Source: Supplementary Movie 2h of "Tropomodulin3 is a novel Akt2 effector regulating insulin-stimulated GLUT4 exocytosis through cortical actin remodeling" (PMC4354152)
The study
The authors work with 3T3-L1 mouse adipocytes in culture and ask how insulin signalling through the kinase Akt2 relates to the actin cytoskeleton near the plasma membrane and to delivery of the glucose transporter GLUT4 to the cell surface.

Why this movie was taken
It is one of a set of live recordings of cells with different knockdowns or re-expressed proteins, each filmed with or without insulin. Here Akt2 is knocked down by shRNA (shAkt2) and the serum-starved cell is given 100 nM insulin; a companion movie shows an Akt2-knockdown cell in the basal state. The cell expresses Lifeact-tdTomato (red), a marker of F-actin. Imaging is by TIRF microscopy (100x objective, 37 °C), which shows only about the lowest 200 nm of the cell, next to the coverslip. Single panel, one colour. Images were taken every 15 s for 30 min, with insulin added at time zero. No clock or scale bar is seen in the frames supplied; the pixel scale is not known. The file holds many repeated frames.

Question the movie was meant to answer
In an Akt2-knockdown cell given insulin, does F-actin at the cell periphery and on the ventral surface change over time, and if so how?

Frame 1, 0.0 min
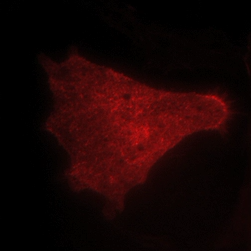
The cell is a 3T3-L1 adipocyte, and we are looking at the actin cortex beneath its attached membrane. Normally insulin activates its receptor and PI3-kinase, PIP3 recruits Akt2 to the membrane, and Akt2 phosphorylates targets such as the Rab-GAP AS160, releasing GLUT4 vesicles for delivery to the surface. Insulin is also known to remodel cortical actin in adipocytes and muscle cells, which is thought to help those vesicles reach and fuse with the membrane. With Akt2 knocked down, the experiment asks whether insulin can still drive that remodelling.

At the moment of insulin addition, this serum-starved cell holds a fine ventral meshwork of F-actin puncta and short filaments, densest under the cell centre, with no thick stress fibres. Its margin is mostly quiet: smooth, concave edges span between anchored corners, probably under tension. The exception is the blunt tip of one extension, where Lifeact marks a rim of F-actin with fine spikes, either filopodia or retraction fibres. Because this rim is already present, it cannot be credited to insulin. The few round gaps in the mesh may be lipid droplets or other organelles excluding actin, or spots where the membrane lifts out of the TIRF field.

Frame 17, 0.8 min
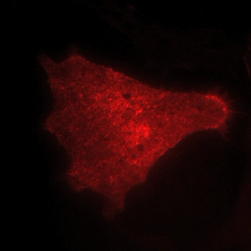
The ventral cortex gathers F-actin just below the upper gap within the first minute, while the margin stays where it was. Lifeact there grows clearly faster than in the rest of the cell over the last part of the interval, so some local assembly is likely. The patch above the lower gap also looks brighter, but it keeps nearly the same contrast with its surroundings (about one-third brighter), and much of that gain comes from a brightening of the whole recording. A second, fainter round clearing now shows between the two gaps, perhaps an organelle pressing against the cortex.

The local gain could reflect early insulin signalling, since receptor and PI3-kinase activation in adipocytes takes seconds to a few minutes. Rac is a likely link from PI3-kinase to actin, but in mouse adipocytes insulin's activation of Rac1 was blocked by an Akt2 inhibitor (PMC6861951), so this route may itself be impaired here. Ordinary cortical turnover is equally possible this early. No ruffle or protrusion has formed, and the tip's F-actin rim holds its position.

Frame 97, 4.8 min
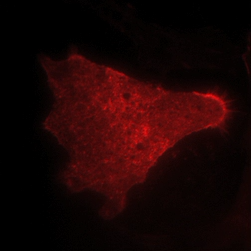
The cell builds F-actin into the rim of its extension, although Akt2 is depleted. The tip's front strengthens gradually from about 3 min, and the upper corner thickens sharply in the last minute and spreads back along one flank. The tip itself barely advances, so new polymer there is probably being offset by retrograde flow or membrane tension. Thinner F-actin edging appears along parts of both long sides, and a tiny bud of F-actin forms on the flank opposite the concave one, near the base of the extension.

Beneath the centre, the F-actin below the upper gap keeps gathering to a peak at about 2–3.5 min and has largely dispersed by 4.8 min, so this was a rise and fall over a few minutes. The patch above the lower gap stays in place, only slightly weaker. The rim's gain is larger than any change in the cortex behind it, so brightness changes in the recording do not explain it.

The timing fits insulin acting through PI3-kinase with residual Akt activity, or an Akt-independent route, but spontaneous edge activity is also possible.

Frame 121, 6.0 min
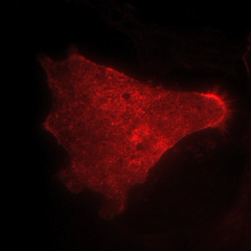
The ventral cortex rearranges F-actin within local patches while the rim of the extension keeps growing, so centre and edge are not simply trading polymer. The patch above the lower gap dips at about 5.3 min and regains its contrast by 6.0 min at the same site, without having disappeared. A second patch gathers near the adjacent flank, with a small ring-like cluster just below the gap. The whole recording changes brightness from step to step, but that would not rearrange individual patches. Local Arp2/3-driven assembly and disassembly is a likely cause, perhaps around endocytic sites or organelles, though Lifeact alone cannot tell.

The upper corner of the tip thickens further, to more than one and a half times the brightness of the general cortex, without advancing. A thin F-actin edge now lines the side corner opposite the extension. Peripheral actin assembly therefore continues despite Akt2 knockdown, but it has produced no large ruffle or sustained spreading. Whether insulin drives it remains unresolved.

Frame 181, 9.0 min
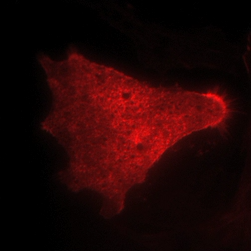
The ventral cortex holds more F-actin near the coverslip overall, and beneath the centre it becomes a denser, more even mesh. The ring-like cluster below the lower gap loosens by about 7 min, and the patch near the flank spreads along that edge. From about 8 min the mesh between the two gaps, and the patch above the lower gap, strengthen relative to the rest of the cell, which points to local assembly. The cortex on the side away from the extension lags behind this gain but does not lose signal. The two gaps stay put while the mesh around them changes, favouring stable organelles such as lipid droplets over transient actin loss.

At the margin, the tip's front keeps its F-actin, but its upper corner gives back part of its earlier gain. The side corner also loses some of the thin edge it had at 6.0 min and is left small and spiky. Short spikes and a faint thin web now stand off the opposite flank near the base of the extension, perhaps the start of a small protrusion. Nine minutes into insulin, this Akt2-depleted cell remodels its edge locally without sustained ruffling; whether insulin drives the central gain is unresolved.

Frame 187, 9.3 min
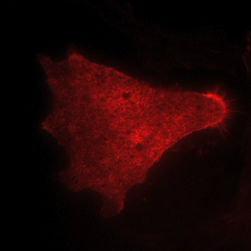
The cell shows no resolvable actin change over this one 15 s acquisition step. Lifeact dims by about a tenth beneath the centre, but a neighbouring cell dims equally, so this is a change in the recording rather than depolymerisation. Relative to the rest of the cell, the patch above the lower gap holds its brightness and the mesh between the gaps loses only a few percent.

The fine mesh changes its pattern no more than it does in a typical step. In this cell the pattern shifts by a modest amount every 15 s, which fits continuous cortical turnover, perhaps through severing and renewed polymerisation. Both large gaps remain in place, consistent with organelles pressing on the cortex.

The outline does not move, and the extension neither advances nor ruffles, so no new peripheral response appears.

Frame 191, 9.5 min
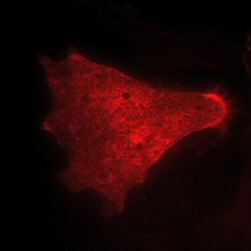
The ventral cortex brings one thin, straight F-actin bundle out of its mesh between the two large gaps. A faint trace of this bundle was already present at 9.3 min, so it probably thickened by added or bundled filaments, or moved closer to the coverslip, rather than forming from nothing. The mesh around it gains slightly more than the rest of the cell, consistent with local assembly. The bundle is much finer than a stress fibre and stands alone, so it gives no sign of a general switch to contractile bundles.

The cell as a whole brightens within a single 15 s step, and a neighbouring cell brightens by the same fraction, so this rise belongs to the recording and not to coordinated polymerisation.

The patch above the lower gap and the concave flank keep their relative strength. The extension's tip holds its rim without ruffling, so there is still no clear new peripheral response to insulin.

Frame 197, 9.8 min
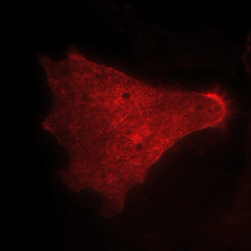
The ventral cortex strengthens its straight F-actin bundle relative to the surrounding mesh, even as the recording dims, so the bundle is a real structure lasting at least tens of seconds and not a product of the 9.5 min brightening. A finer, curved strand now shows more clearly between it and the upper gap, and faint arcs appear in the mesh on the far side of the lower gap. These may be small bundles forming from the mesh, or existing ones that are simply easier to see.

The central mesh and the base of the extension dim in a single acquisition step together with a neighbouring cell, so this is not filament loss. The compact patch above the lower gap remains in place, as it has since the start, so it is probably a locally maintained actin-rich site, although its cause is unknown.

The concave flank's F-actin edge, the outline and the tip rim hold still, with no new peripheral ruffling.

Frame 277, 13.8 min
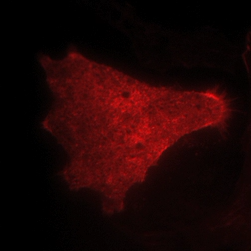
The ventral cortex dismantles its straight F-actin bundle about a minute and a half after it appeared, showing that such bundles are short-lived here. The bundle stands out most at about 10 min, a second one shows toward the base of the extension at 10.4 min, and the first is still faintly visible at 10.8 min but gone by 11.0 min while the two large gaps stay in focus. Loss of crosslinkers or cofilin severing could explain this, though the bundle might also have lifted away from the coverslip.

The patch above the lower gap never disappears. It weakens to about a fifth brighter than its surroundings by 11.3 min, recovers modestly near 12 min, dips again and recovers by 13.8 min, so an actin-rich site persists there while its strength varies.

At the extension's tip, the front of the F-actin rim thins steadily from about 10.5 min and settles slightly further back, while the upper corner and spikes persist. The gain I noted at 4.8 min is therefore fading at the front rather than growing into sustained peripheral remodelling. This fits a limited response without Akt2, but does not prove it.

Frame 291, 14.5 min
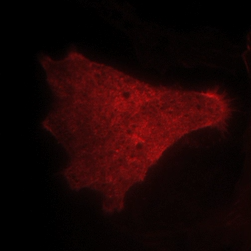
The ventral cortex draws some of its F-actin into a short, straight streak just above the lower gap, within the patch that has persisted there. The streak is faint at 14.0 min and stands out best at 14.5 min, when the rest of the patch looks weaker, so local bundling of existing filaments is as likely as new assembly. The patch's persistence next to a stable gap suggests that an organelle or adhesion there promotes actin nucleation, but neither is labelled.

Thin bundles remain short-lived: a faint strand at the base of the extension is visible at 13.8–13.9 min and then lost in the mesh. The final drop in Lifeact signal spans mesh, flank and tip within one acquisition step and is matched in a neighbouring cell, so it is a change in the recording rather than depolymerisation.

The tip keeps its weakened rim and spikes without advancing. Actin turnover thus continues locally beneath this Akt2-depleted cell, with no new peripheral remodelling attributable to insulin.

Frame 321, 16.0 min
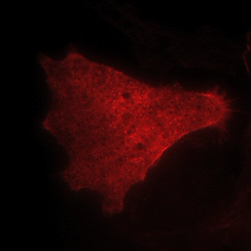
The cell strengthens a continuous F-actin edge along its concave flank beside the lower gap, while the streak near the gap disappears. The streak lasts until 14.8 min, fades at 15.0 min and has merged into the mesh by 15.2 min, and the patch it lay in weakens to its faintest so far. The flank edge sharpens from about 15.5 min and is clearest at 16.0 min, growing along the border without advancing. Its smooth, concave shape fits a tensioned actomyosin cable between anchored points, though myosin is unlabelled and a thin, non-protruding lamellipodial edge is possible.

The extension's tip changes in the opposite sense: its F-actin rim weakens further, especially at the bright corner, and its edge has drawn back very slightly, leaving the spikes standing. Since flank and tip change in opposite directions, a change in brightness or focus does not explain both. On the opposite flank near the base of the extension, a thin, spiky web of F-actin now stands off the border, a small local protrusion. Peripheral actin therefore still remodels locally despite Akt2 depletion, without large ruffles or spreading, and its dependence on insulin cannot be judged here.

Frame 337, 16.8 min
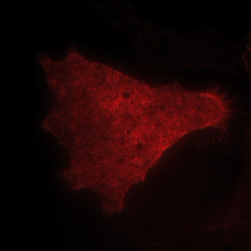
The cell keeps F-actin around the front of its extension at the weaker level it had fallen to, but arranges it into a smoother arc. The tip rim is patchy at 16.0 min, reads as a more continuous curve by 16.6 min, and lies slightly behind the bases of the spikes. Its overall strength does not recover, so filaments are probably being rearranged there rather than newly built in quantity. The 16.8 min drop in Lifeact signal is matched in a neighbouring cell and is not actin loss.

The concave flank keeps its F-actin edge, so that structure lasts close to a minute or more. On the opposite flank, the thin, spiky web near the base of the extension fills in further, so this small protrusion is being maintained. The patch above the lower gap reaches its faintest at about 16.3 min and begins to return, while a small cluster below the gap tightens at 16.5 min. Peripheral actin in this Akt2-depleted cell remodels in small places, without large ruffles or spreading.

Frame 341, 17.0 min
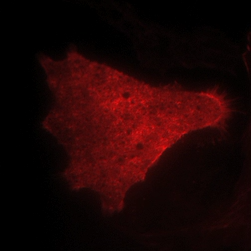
The ventral cortex regains the Lifeact signal it lost at 16.8 min, and a neighbouring cell regains the same fraction, so dip and recovery belong to the recording. Beyond that shared rise, the patch just above the lower gap gains a few percent more than the rest of the cell, so local assembly probably continues there.

The concave flank's F-actin edge sharpens again in the same place, most toward the end away from the extension, so its fading at 16.8 min was not disassembly. It has now lasted about a minute and a half without advancing, which fits a tensioned cable better than a protruding edge, though myosin is unlabelled.

The compact cluster below the lower gap loosens into the mesh, as does a tiny ring-like cluster near the flank. These small assemblies therefore probably turn over within tens of seconds. The extension's tip keeps its arc and spikes without advancing, so no new peripheral response to insulin appears.

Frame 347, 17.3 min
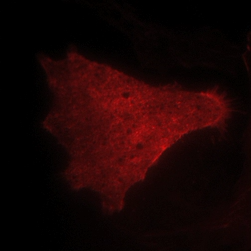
The ventral cortex keeps its arrangement while the whole recording dims in a single acquisition step. A neighbouring cell dims by the same fraction, so this is not cell-wide depolymerisation. Once that shared drop is allowed for, the F-actin concentrations below the upper gap and above the lower gap are both unchanged, so neither was a one-step event.

The concave flank keeps its F-actin edge beside the lower gap and toward the extension, so the border structure is stable over this step. The extension's tip is the one place that loses a little more than the rest: its smooth arc becomes diffuse at the front and along the corner nearer the concave flank, while the upper corner and spikes remain. Rim filaments may be turning over there, but one step cannot establish it.

The cell's outline holds still, so there is still no ruffling or spreading under insulin.

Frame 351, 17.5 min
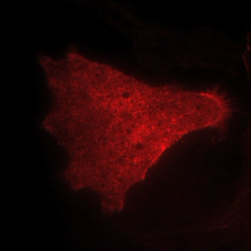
The ventral cortex strengthens its two F-actin concentrations, above the lower gap and below the upper gap, by a few percent more than the rest of the cell. The larger, cell-wide rise in Lifeact signal is shared by a neighbouring cell and so is not filament assembly. The patch above the lower gap has been gaining contrast since its low point near 16.3 min, so its growth is probably real. The tip's arc also reads more clearly behind its spikes, so the rim turnover I suggested at 17.3 min is unsupported.

A small, punctate F-actin cluster shows again just below the lower gap, while the two large gaps keep their places. This fits continuing nucleation around a stable organelle.

The concave flank keeps its F-actin edge, now brightest at the end nearer the extension and thinner along the rest, perhaps because filaments concentrate at an anchor point. Neither flank nor tip advances, so the Akt2-depleted cortex still turns over without insulin-evoked ruffling being evident.

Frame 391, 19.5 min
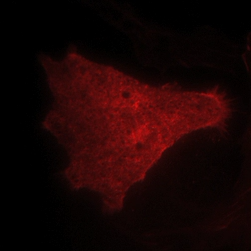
The ventral cortex builds up its F-actin patch just above the lower gap, from about a quarter to more than a third brighter than its surroundings, continuing a rise under way since about 16.3 min. A small, bright cluster also gathers below the upper gap by 19.5 min, while the cluster below the lower gap disperses. A faint straight strand reaches from the patch toward the upper gap from about 19.0 min.

The cell redistributes F-actin along its concave flank. The edge is sharp at 18.1 min, then its brightest stretch shifts away from the extension by 18.8 min and dims, leaving a thinner but continuous line at 19.5 min. The flank does not spring outward, so any tension on this border is still being carried. The fixed anchor point I suggested at 17.5 min now looks unlikely.

On the opposite flank, the thin web near the base of the extension brightens into a small frilled edge, strongest at about 18.5–19 min, possibly a minor ruffle. It stays small, and the tip does not advance, so large-scale peripheral remodelling is still absent.

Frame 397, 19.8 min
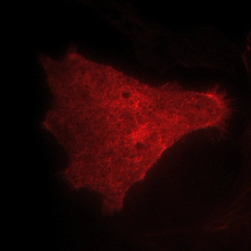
The ventral cortex brings its F-actin patch above the lower gap to the highest contrast it has shown, about 1.4 times its surroundings, and a short, straight bundle now runs clearly from that patch toward the upper gap. A faint trace of the bundle was present at 19.5 min and a little before, so filaments probably joined or were crosslinked into it, although closer membrane contact could also reveal it. It lies in much the same region as the bundle that dissolved by 11.0 min, which hints that this part of the cortex repeatedly favours bundling, perhaps between two actin-rich sites.

The patch's last gain is small and completes a rise of several minutes. Most of the sudden brightening over the cell is shared by a neighbouring cell and does not report actin. The small frilled projection near the base of the extension is unchanged or slightly fainter relative to the cell. The tip's upper corner intensifies a little, but neither it nor the concave flank advances, so large-scale peripheral remodelling remains absent in this insulin-treated, Akt2-depleted cell.

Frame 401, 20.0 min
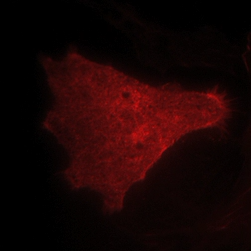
The ventral cortex keeps its patch above the lower gap at full contrast while the short, straight bundle beside it fades to a faint trace. The bundle may have been severed or come uncrosslinked, but the whole recording dims in this step, neighbouring cell included, so a thin structure could also be harder to see. The patch loses no more than the rest of the cell within measurement noise, so it is maintained rather than dispersed.

The concave flank runs slightly against this dimming: its F-actin edge reads as a smoother, more continuous line from the bend beside the lower gap to the next corner. The cell is therefore probably reinforcing the edge it had thinned by 19.5 min, showing that this border cycles its actin in place. The flank does not advance, and the tip's inner arc fades a little while its spikes stay, so no large ruffle or spreading follows in this insulin-treated, Akt2-depleted cell.

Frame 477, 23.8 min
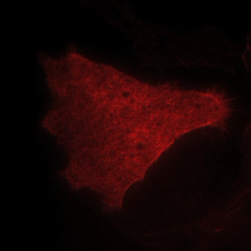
The ventral cortex evens out its two central F-actin concentrations. The patch above the lower gap is still strong at 20.5 min, spreads toward the concave flank by 21.2 min, narrows to a curved cluster at 21.9 min, broadens again, and by 23.8 min has dropped from about 1.4 to 1.25 times its surroundings. The patch below the upper gap also spreads out and fades. The flank stays bright as the centre evens out, so local disassembly outpacing nucleation is likely.

The flank's F-actin edge now runs smoothly from near the lower gap to the underside of the extension's tip, its small kinks flatten, and the border has drawn in slightly. This favours a tensioned border, though myosin is unlabelled. The tip's upper corner loses F-actin and the tip's edge also sits slightly further back, leaving its spikes behind.

The thin, frilled protrusion on the opposite flank persists and reaches furthest at about 22–23 min, by roughly a fifth of the extension's width, then flattens. It is therefore a small protrusion maintained for several minutes, the one place where this Akt2-depleted cell has extended its edge. Margin activity otherwise remains local, without cell-wide spreading.

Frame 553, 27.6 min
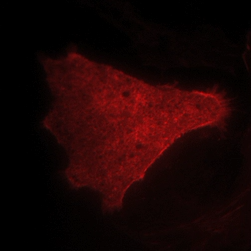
The ventral cortex lets its patch above the lower gap weaken a little further, to its faintest of this interval near 24.5 min, then strengthens it again to about a third brighter than its surroundings by 26 min. By 27.6 min it has loosened into a broader field of puncta reaching the base of the extension. A second cluster forms beside the upper gap by 26.9 min and narrows into a short streak. These slow changes within a site that never empties suggest shifts in the balance of nucleation and dispersal, rather than separate events.

At the margin, the tip's upper corner regains some of its F-actin rim by 26.9 min without advancing. The concave flank's edge reaches its strongest of the recording so far at about 26.5–27 min, but becomes beaded toward the extension, which weakens my picture of one smooth, taut cable. The opposite flank keeps its small frilled protrusion. Late after insulin, this Akt2-depleted cell thus holds more F-actin along one flank than it did at the start, while the rest of its margin changes only locally, without large ruffles or spreading.

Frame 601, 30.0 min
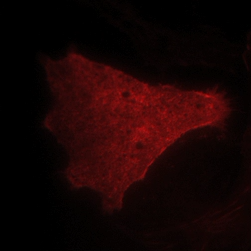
The ventral cortex keeps its patch above the lower gap to the end of the recording. Puncta there gather by 28.8 min, break into short streaks at about 29.2 min and are compact again at 30.0 min, when the patch stands about a third above its surroundings, much as at 0.0 min. The streak beside the upper gap has merged into the mesh by 28.0 min. This fits a site where nucleation is maintained while individual filaments are severed or dispersed, probably by Arp2/3 and cofilin, though neither is labelled.

The margin changes little. The tip's front arc is diffuse by 28.8 min while its upper corner stays bright, and the tip's edge sits slightly behind its starting position, with the spikes left standing. The frilled protrusion on the opposite flank flattens but is still present. The concave flank keeps its strengthened F-actin edge; its thinner look at 30.0 min coincides with a dim step of the whole recording.

Over 30 min with insulin, this Akt2-depleted cell turned over cortical actin and reinforced one flank without large ruffles or spreading. That fits a need for Akt2 in insulin-driven peripheral remodelling, but one cell cannot prove it.

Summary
In adipocytes, insulin acts through PI3-kinase and Akt2 to release GLUT4 vesicles, and it also remodels the cortical actin those vesicles must cross. One known link is the filament-capping protein Tmod3, an Akt2 substrate whose phosphorylation regulates cortical F-actin remodelling (PMC8095187). This Akt2-depleted cell kept its ventral F-actin mesh turning over for 30 min with insulin but changed little in overall form. The rim at the extension's tip, present at 0.0 min, thickened sharply by 4.8–6.0 min and then faded, at the front from about 10.5 min and without recovery; the upper corner partly returned late. The tip drew back slightly. The concave flank gained an F-actin edge that varied (clear at 16.0–18 min, thinner at 19.5 min, strongest near 26.5 min) but ended stronger than it began. A small, thin protrusion grew on the opposite flank and was largest at 22–23 min. Beneath the centre, one patch above the lower gap persisted throughout, weakest near 16.3 min and strongest at 19.8 min, and thin bundles lasted a minute or two (9.3–11.0, 19.0–20.0 min). Local nucleation, severing and bundling probably drive this. The frequent cell-wide dips and rises were shared by neighbouring cells, so they belong to the recording.

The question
Yes, F-actin changes at both sites, but locally. At the periphery, the tip rim rises and then declines, one flank gains a lasting edge, and one small protrusion forms. No large ruffle or spreading appears, and the outline at 30.0 min closely matches that at 0.0 min. On the ventral surface, average signal rises by about a tenth by 9 min and is back at or below its start by the end, with no lasting gain. The companion movies give the contrast. A control-knockdown cell with insulin builds F-actin around much of its perimeter, and its ventral signal rises about 1.7-fold by 24–28 min. An Akt2-knockdown cell without insulin keeps a steady edge and changes by only about a tenth. The insulin-treated Akt2-depleted cell resembles the latter far more, apart from its early tip rim and flank edge. This supports a need for Akt2 in sustained remodelling, but it is one cell per condition. Residual Akt2 is unknown, and the early rim could be spontaneous.

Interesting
1. The F-actin patch just above the lower gap stays at one site for the whole recording, about 1.1 to 1.4 times its surroundings. An organelle or adhesion there may favour nucleation. I am confident of the persistence, but not of its cause. Imaging Lifeact with lipid-droplet, clathrin and paxillin markers, then inhibiting Arp2/3, would test this.

2. The tip's edge withdraws by a little under a tenth of the extension's width over 30 min, and the concave flank draws in slightly, while the spikes persist. The spikes may be retraction fibres left behind rather than extending filopodia, and the flank edge may be under tension. My confidence is moderate. A membrane marker, a fascin or myosin X label, and a myosin II label would distinguish these.

3. A neighbouring cell beyond the concave flank grows markedly brighter over the first 7 min, then shows clearer straight F-actin fibres by 19.5 and 30.0 min, unlike the fine mesh here. It may be responding to insulin differently, or merely settling into the TIRF field; my confidence is low. Wider-field TIRF with epifluorescence, plus Akt2 staining per cell, would test both.

